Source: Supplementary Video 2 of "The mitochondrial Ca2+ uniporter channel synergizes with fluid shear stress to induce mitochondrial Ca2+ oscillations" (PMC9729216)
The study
The authors grow human umbilical vein endothelial cells (HUVECs) as monolayers in flow-chamber slides, expose them to arterial-level fluid shear stress (12 dynes/cm2), and ask what the amount of MCU, the mitochondrial calcium uniporter channel, does to calcium inside mitochondria.

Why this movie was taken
It shows cells transduced with an adenovirus to overexpress MCU; a companion movie shows cells without it. All cells also express mito-GCaMP6 (green), a calcium indicator targeted to the mitochondrial matrix that is brighter when mitochondrial calcium rises. Single panel, widefield fluorescence, 63x objective. The protocol is 1 min static, then 9 min of flow, captured at 1 frame/s and saved at 30 frames/s. The file's frame count (711) does not match 600 captured frames, so the exact time of each frame is unsure. No clock, scale bar or flow marker is visible in the first and last frames.

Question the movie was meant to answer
Does mitochondrial calcium change in MCU-overexpressing cells before and during flow, and if so when, in which cells, and with what pattern over time?

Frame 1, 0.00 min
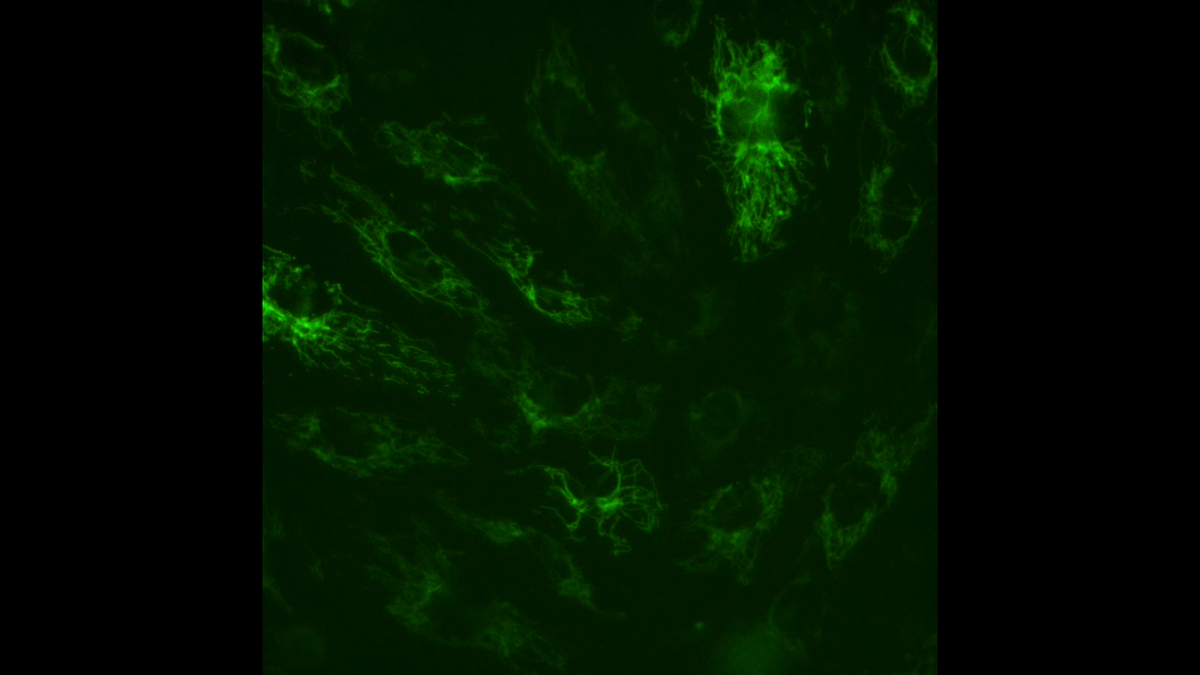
These are human endothelial cells in a confluent monolayer, the cell type that lines vessels and senses the drag of flowing blood. In endothelium generally, shear stress raises cytosolic calcium through entry at the plasma membrane and IP3-triggered release from the ER. Mitochondria take up part of that calcium through MCU, a channel in the inner membrane driven by the matrix's negative potential, and exchangers such as NCLX return it. Matrix calcium stimulates ATP production, but overload is harmful. Uniporter opening is normally gated by MICU proteins, so extra MCU may raise uptake capacity, alter its threshold, or both; the experiment asks how this shapes the response to flow.

By the protocol, the cells should now be static. Mito-GCaMP6 outlines mostly thread-like, branching mitochondria that crowd around unlabelled nuclei and extend toward the cell edges, with no widespread fragmentation or swelling that would suggest overload. Signal differs greatly between neighbours: one cell has a dense, bright network, while several beside it are barely visible. That spread could reflect resting matrix calcium, but unequal sensor expression, or focus, is at least as likely. A single frame cannot separate these, so each cell's later change from its own baseline is the useful measure.

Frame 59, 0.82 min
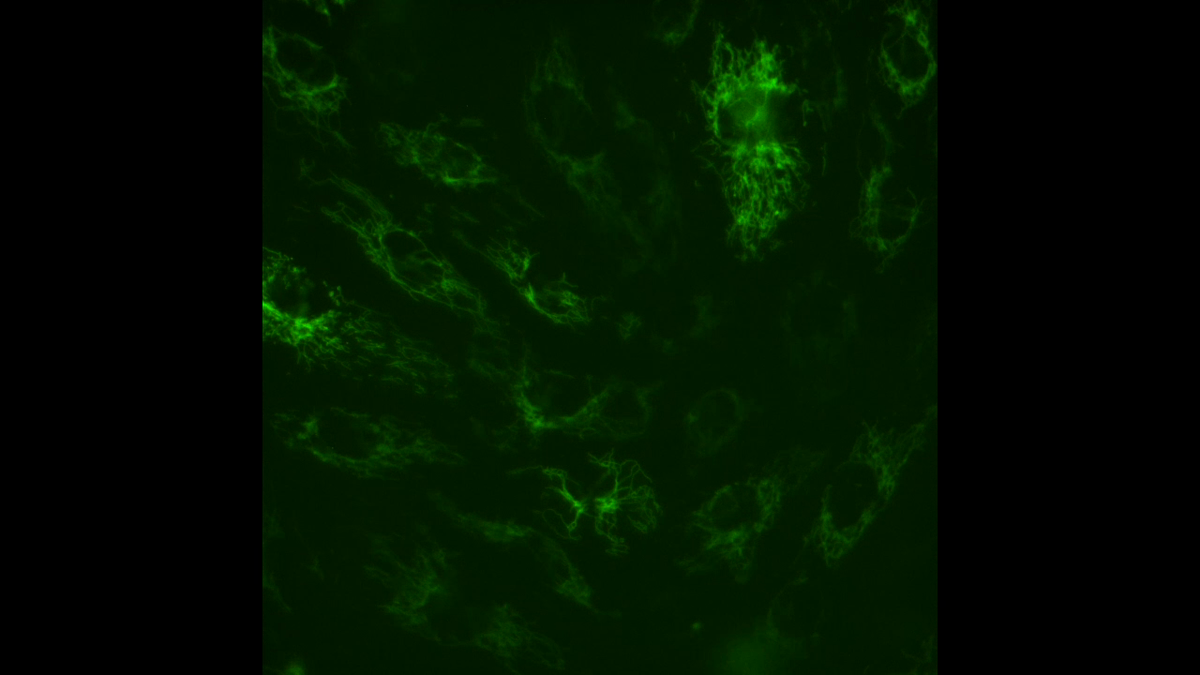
The cells hold matrix calcium close to its starting level through what should be mostly the static minute. No cell shows a clear rise, spike or wave in mito-GCaMP6. Any small dimming, as in the brightest cell, is gradual and slight enough to be bleaching or a focus shift.

A flat signal suggests that uptake and efflux are roughly balanced. At resting cytosolic calcium the uniporter is probably still largely closed by MICU gating, with exchangers removing what leaks in, so extra MCU alone does not produce visible spontaneous transients or progressive loading here. A raised but steady baseline remains possible, because this movie has no control cells to compare.

The bright and dim neighbours keep their ranking, which fits fixed differences in sensor expression but does not exclude stable differences in calcium. Individual threads shift and bend slightly, probably from normal transport along microtubules, while the networks stay filamentous.

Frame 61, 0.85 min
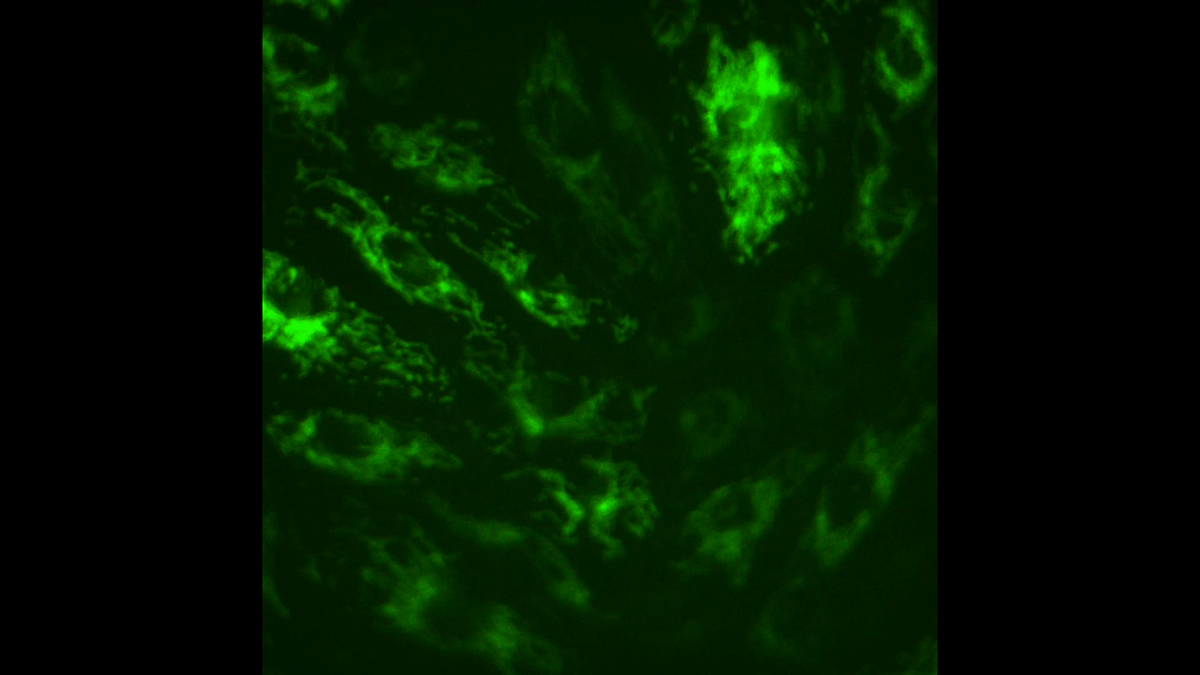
The endothelial cells probably meet flow here, but the jump in mito-GCaMP6 cannot all be read as calcium loading. Nearly every labelled cell brightens between two neighbouring frames, and most roughly double whether they began bright or faint. The faint neighbours therefore change by a similar proportion, although their absolute gain is small. Cells without extra MCU, in the companion movie, make a similar twofold step at the same point. A uniform, instantaneous doubling, together with a sideways shift of the field and a loss of focus, fits a changed light level or restarted recording at least as well as a calcium rise shared by all cells.

Some cells exceed the common step, notably the oval cell at the lower left (about threefold) and the pale networks below it. These are better candidates for real matrix uptake, probably shear-triggered calcium entry and ER release opening MICU-gated uniporters, though focus adds uncertainty.

No wave crosses the monolayer at this sampling. A blurred body near the lower edge disappears, as if washed away. The mitochondria look stubbier, but blur is enough to explain that.

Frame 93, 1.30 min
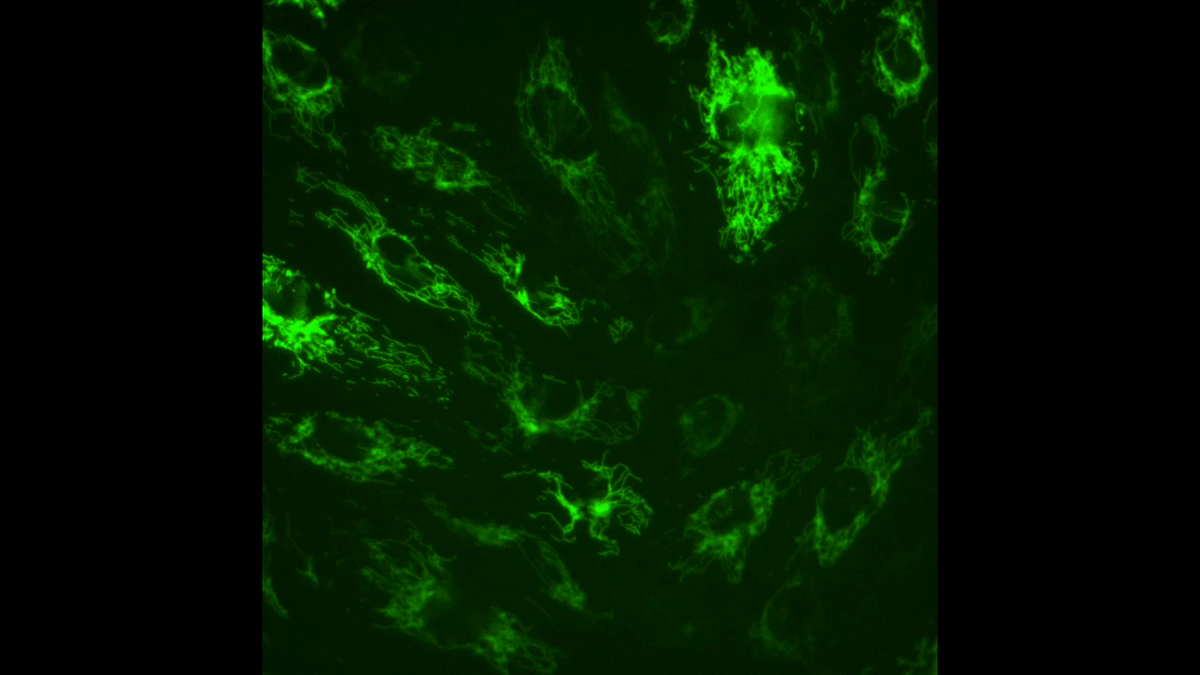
Individual endothelial cells now show matrix calcium changes of their own, over and above the shared step. A pale, elongated cell in the upper centre brightens by about half over some 12 s, peaks near 1.1 min and is already falling by the end of the interval. Its neighbour barely changes, and the rise continues after its threads come into focus, so a real calcium transient is likely: probably ER release or entry, uptake through MCU, then clearance by NCLX-type exchange. The oval cell at the lower left brightens for a few seconds, falls by about a quarter and starts to recover, although a second brief loss of focus overlaps its fall.

Most other cells, including the brightest, stay within several percent of the level reached at the step. A plateau of matrix calcium could do this, but so could a changed light level, so only the cell-specific changes are firm evidence of calcium movement.

Once focus returns, the mitochondria are long, thin and branched around the nuclei. The left-edge bright cell has many short, separate rods, but these persist unchanged, so there is no sign of acute overload damage so far.

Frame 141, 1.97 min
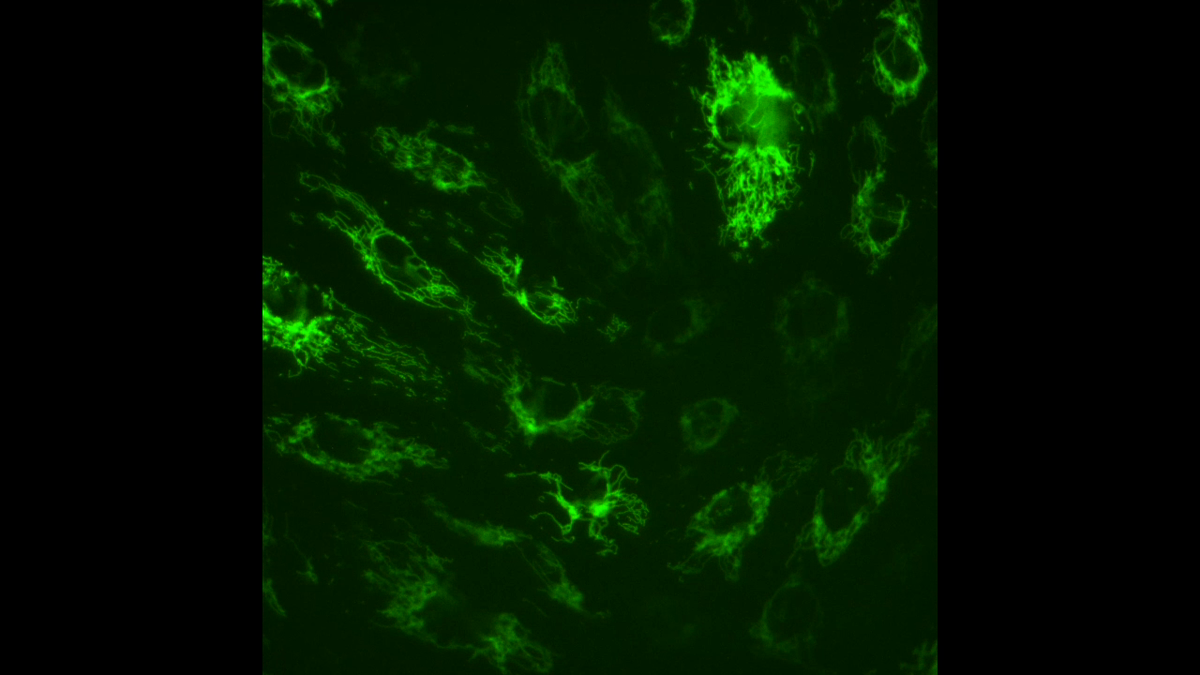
Several endothelial cells are clearing matrix calcium while others hold theirs. The pale elongated cell in the upper centre completes its transient and flattens soon after the interval begins. The left-edge bright cell loses about a fifth of its mito-GCaMP6 signal in 40 s, while the star-shaped cell hardly changes and the brightest cell loses only a few percent. Its threads stay equally sharp as it dims, and bleaching alone should not single it out. Efflux outrunning MCU uptake as cytosolic calcium settles is therefore the likelier cause, probably through NCLX-type exchange.

The oval cell at the lower left and the pale network below it each make a second, smaller rise near 1.5 min, about 10 to 20% above their falling level, then decline again. These look like damped echoes of the first response and suggest that release and uptake are starting to repeat in a few cells. Their timing differs slightly, which argues against one event in the whole field.

Long networks persist around the nuclei while loose mitochondria shift and bend, with no sign of acute swelling or widespread fission.

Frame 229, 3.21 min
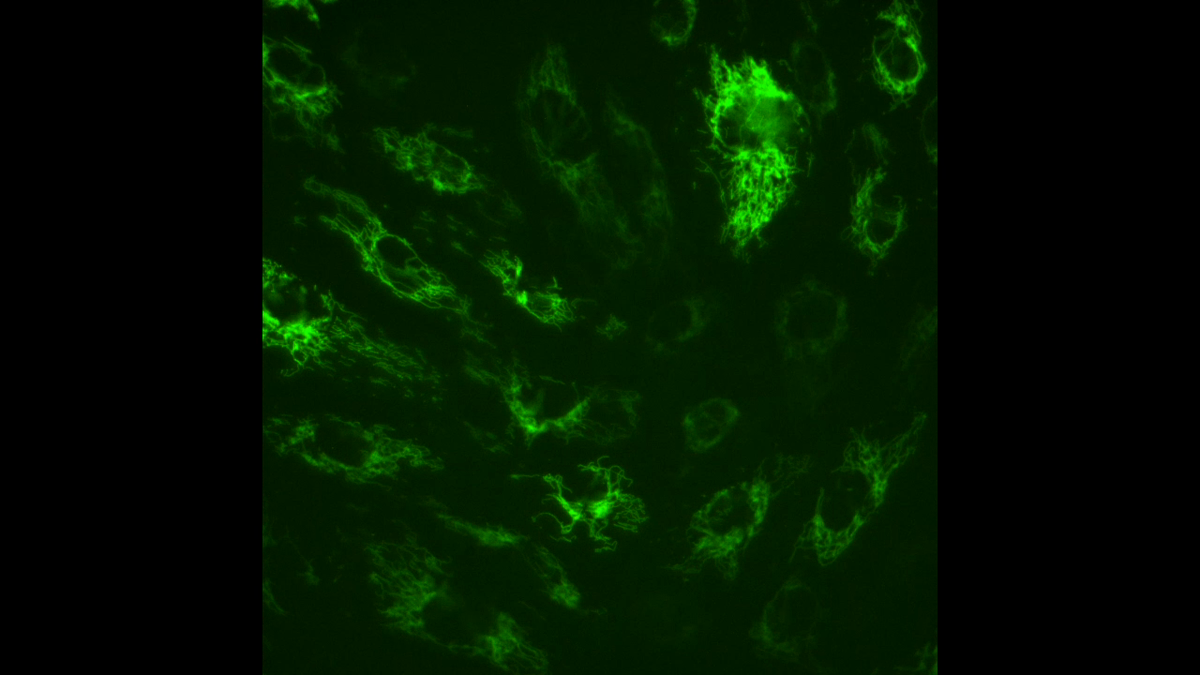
A small rhythmic matrix calcium signal is emerging in the pale cell at the lower left, while most endothelial cells fade slowly. Its two patches of mitochondria lie either side of one unlabelled nucleus, joined by a thin perinuclear strand, and probably belong to one cell. They show low ripples of roughly 6 to 15%, small enough to miss by eye. Repeated ER release with MCU uptake and exchanger clearance could produce them, but at this size they are only suggestive.

Elsewhere mito-GCaMP6 falls gently without clear repeated spikes. The left-edge bright cell continues to lose signal faster than the brightest cell, so some efflux is still likely there; bleaching can account for much of the loss shared by the others. Focus adds to the fading of thin margins, where threads blur as they dim.

Matrix calcium does not collapse in any cell, which suggests the inner membrane remains polarised, though potential is not measured. Outer threads of some cells look less spread, but focus could do this, and the networks remain filamentous.

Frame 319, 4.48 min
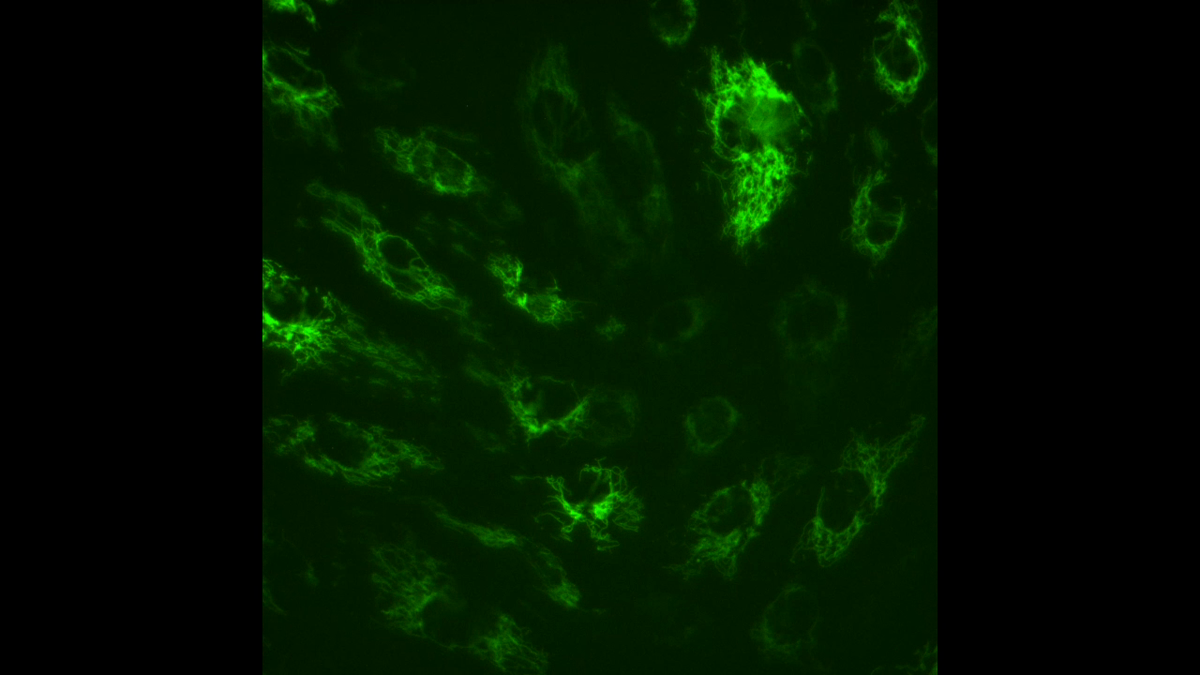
Matrix calcium is now oscillating in a few endothelial cells. The pale lower-left cell brightens and fades about every 20 s, with at least four rises of roughly 10 to 20%, and both sides of its network move together. The oval cell just above it has begun larger, slower pulses, at about 3.97 and 4.45 min, around 20% high. The two cells peak at different moments, and most of the monolayer stays smooth, so neither a light change nor a focus shift of the whole field explains this.

The probable cycle is ER calcium release, uptake through MCU near the release sites, and return by exchangers before the next release. In other cells, cytosolic oscillations are copied into the matrix through MCU (PMC4086884); cytosolic calcium is not imaged here.

The remaining cells dim slowly, which fits bleaching with perhaps some net efflux. Each pulse falls back to its slowly declining base with no abrupt, permanent loss, giving no sign of permeability-pore opening. Thin margins blur and fade more than perinuclear mitochondria, so focus drift still contributes, and the more open mesh in the brightest cell cannot be read as fusion or fission.

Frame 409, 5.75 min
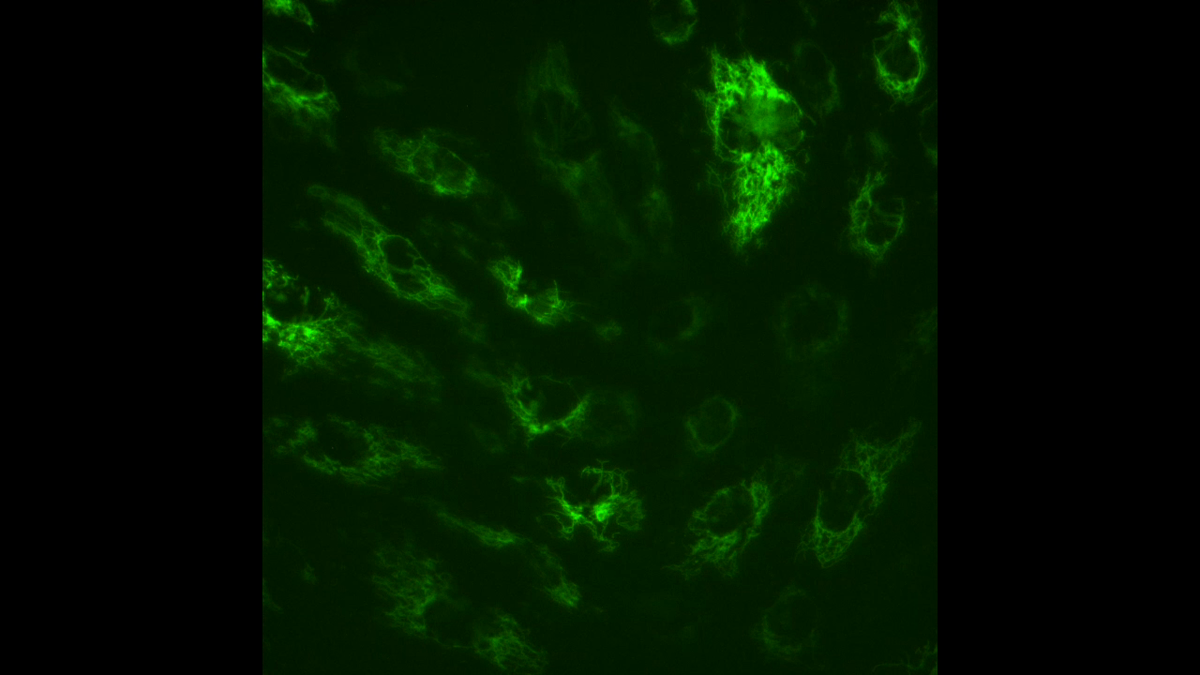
The matrix calcium oscillations become stronger and reach more endothelial cells. The oval cell at the lower left now pulses about every 20 s, at roughly 4.82, 5.15 and 5.49 min, each time gaining 30 to 40% and settling again, with a pulse lasting about 8 s at half height. The pale cell below it keeps its own rhythm of similar period and smaller size. The star-shaped cell gives a first faint pulse near 5.4 min. The elongated cell beside the left-edge bright cell jumps by about a fifth between two frames at 5.21 min and decays over several seconds.

These pulses are not simultaneous, and the integrated signal of each cell rises, which defocus would not produce. Each cell is probably running its own loop of ER release, MCU uptake and exchanger clearance. Regular return to a base suggests that efflux keeps pace with repeated loading. In other work such pulses stimulate matrix dehydrogenases, but ATP is not measured here.

The brightest cell and several others stay smooth. Their slow fading fits bleaching and focus drift, strongest in thin margins. Networks around the nuclei remain filamentous, with no sign of overload damage.

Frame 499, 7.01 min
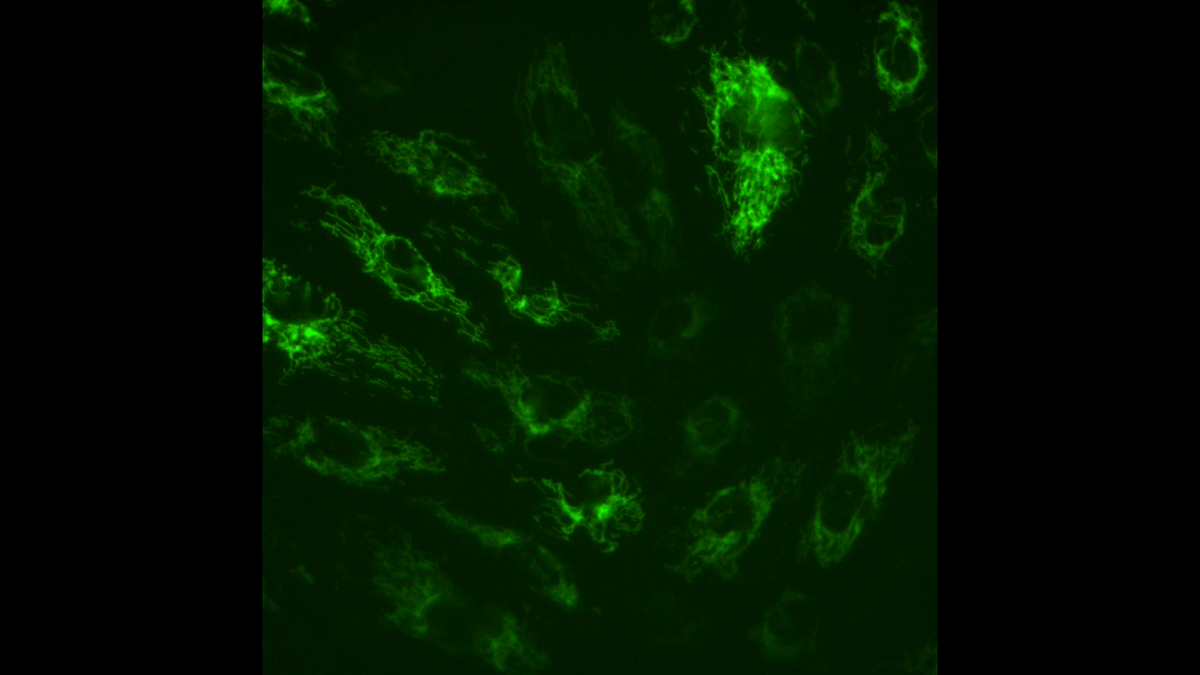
Several endothelial cells keep oscillating, each on its own schedule. The oval lower-left cell pulses at about 5.86, 6.17, 6.54 and 6.93 min, gaining 20 to 35%; the pale cell below it makes four smaller pulses; and the star-shaped cell joins clearly, with rises near 6.34 and 6.73 min. Faint networks elsewhere show weaker pulses. Stable spacing within each cell fits a sustained release, MCU uptake and efflux cycle, probably driven by continuing shear, while the brightest cell shows none of it.

Two different events follow near the end. First, focus shifts at about 6.9 min: outer threads of the left-edge bright cell and its elongated neighbour turn crisp with almost no gain in total signal, while the lowest networks blur slightly. The margins had therefore kept their mitochondria, and much of their earlier fading was focus drift. A few seconds later, with focus already restored, the elongated cell's whole network brightens by about a quarter in one frame. Most neighbours do not follow, so this is probably a real calcium rise in that cell.

The left-edge cell's margin still has short rods and its neighbour long threads, with no clear new fission, swelling or overload damage.

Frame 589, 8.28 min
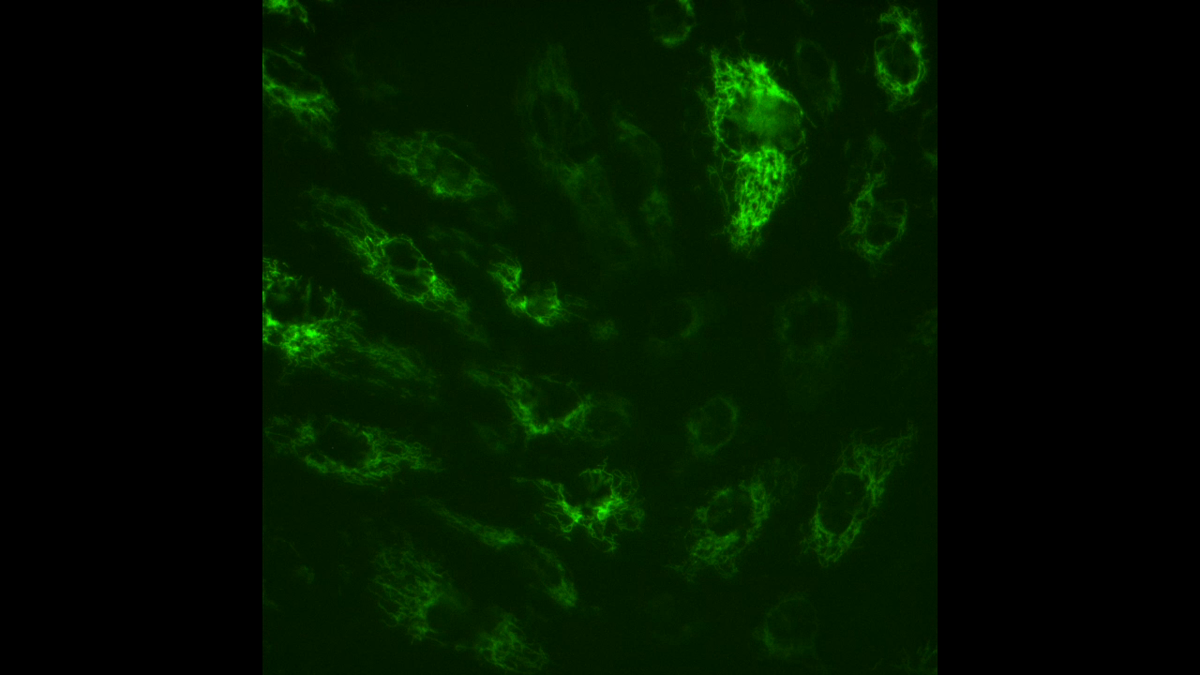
Asynchronous matrix calcium oscillations continue and recruit further endothelial cells. The oval lower-left cell makes four pulses, at about 7.27, 7.58, 7.92 and 8.23 min; the star-shaped cell's pulses grow to roughly 25%; and the cell just above it pulses weakly every 20 s or so. A cell in the upper-left corner gives its first clear pulse near 7.8 min. Each rise is followed by recovery toward a slowly falling base, as repeated ER release, MCU uptake and exchanger efflux would produce.

The elongated cell loses its earlier rise over about half a minute, then jumps by about 30% near 7.97 min and settles within some 12 s. The small bright spots beside its nucleus appear during this rise of its whole network. They may mark mitochondria taking up more calcium near release sites, or threads overlapping in depth.

Outer threads of this cell and the left-edge bright cell blur as they dim early on, so focus accounts for much of that marginal loss. The brightest cell shows no comparable pulses. Networks stay long and filamentous through many cycles in the active cells, giving no visible overload damage.

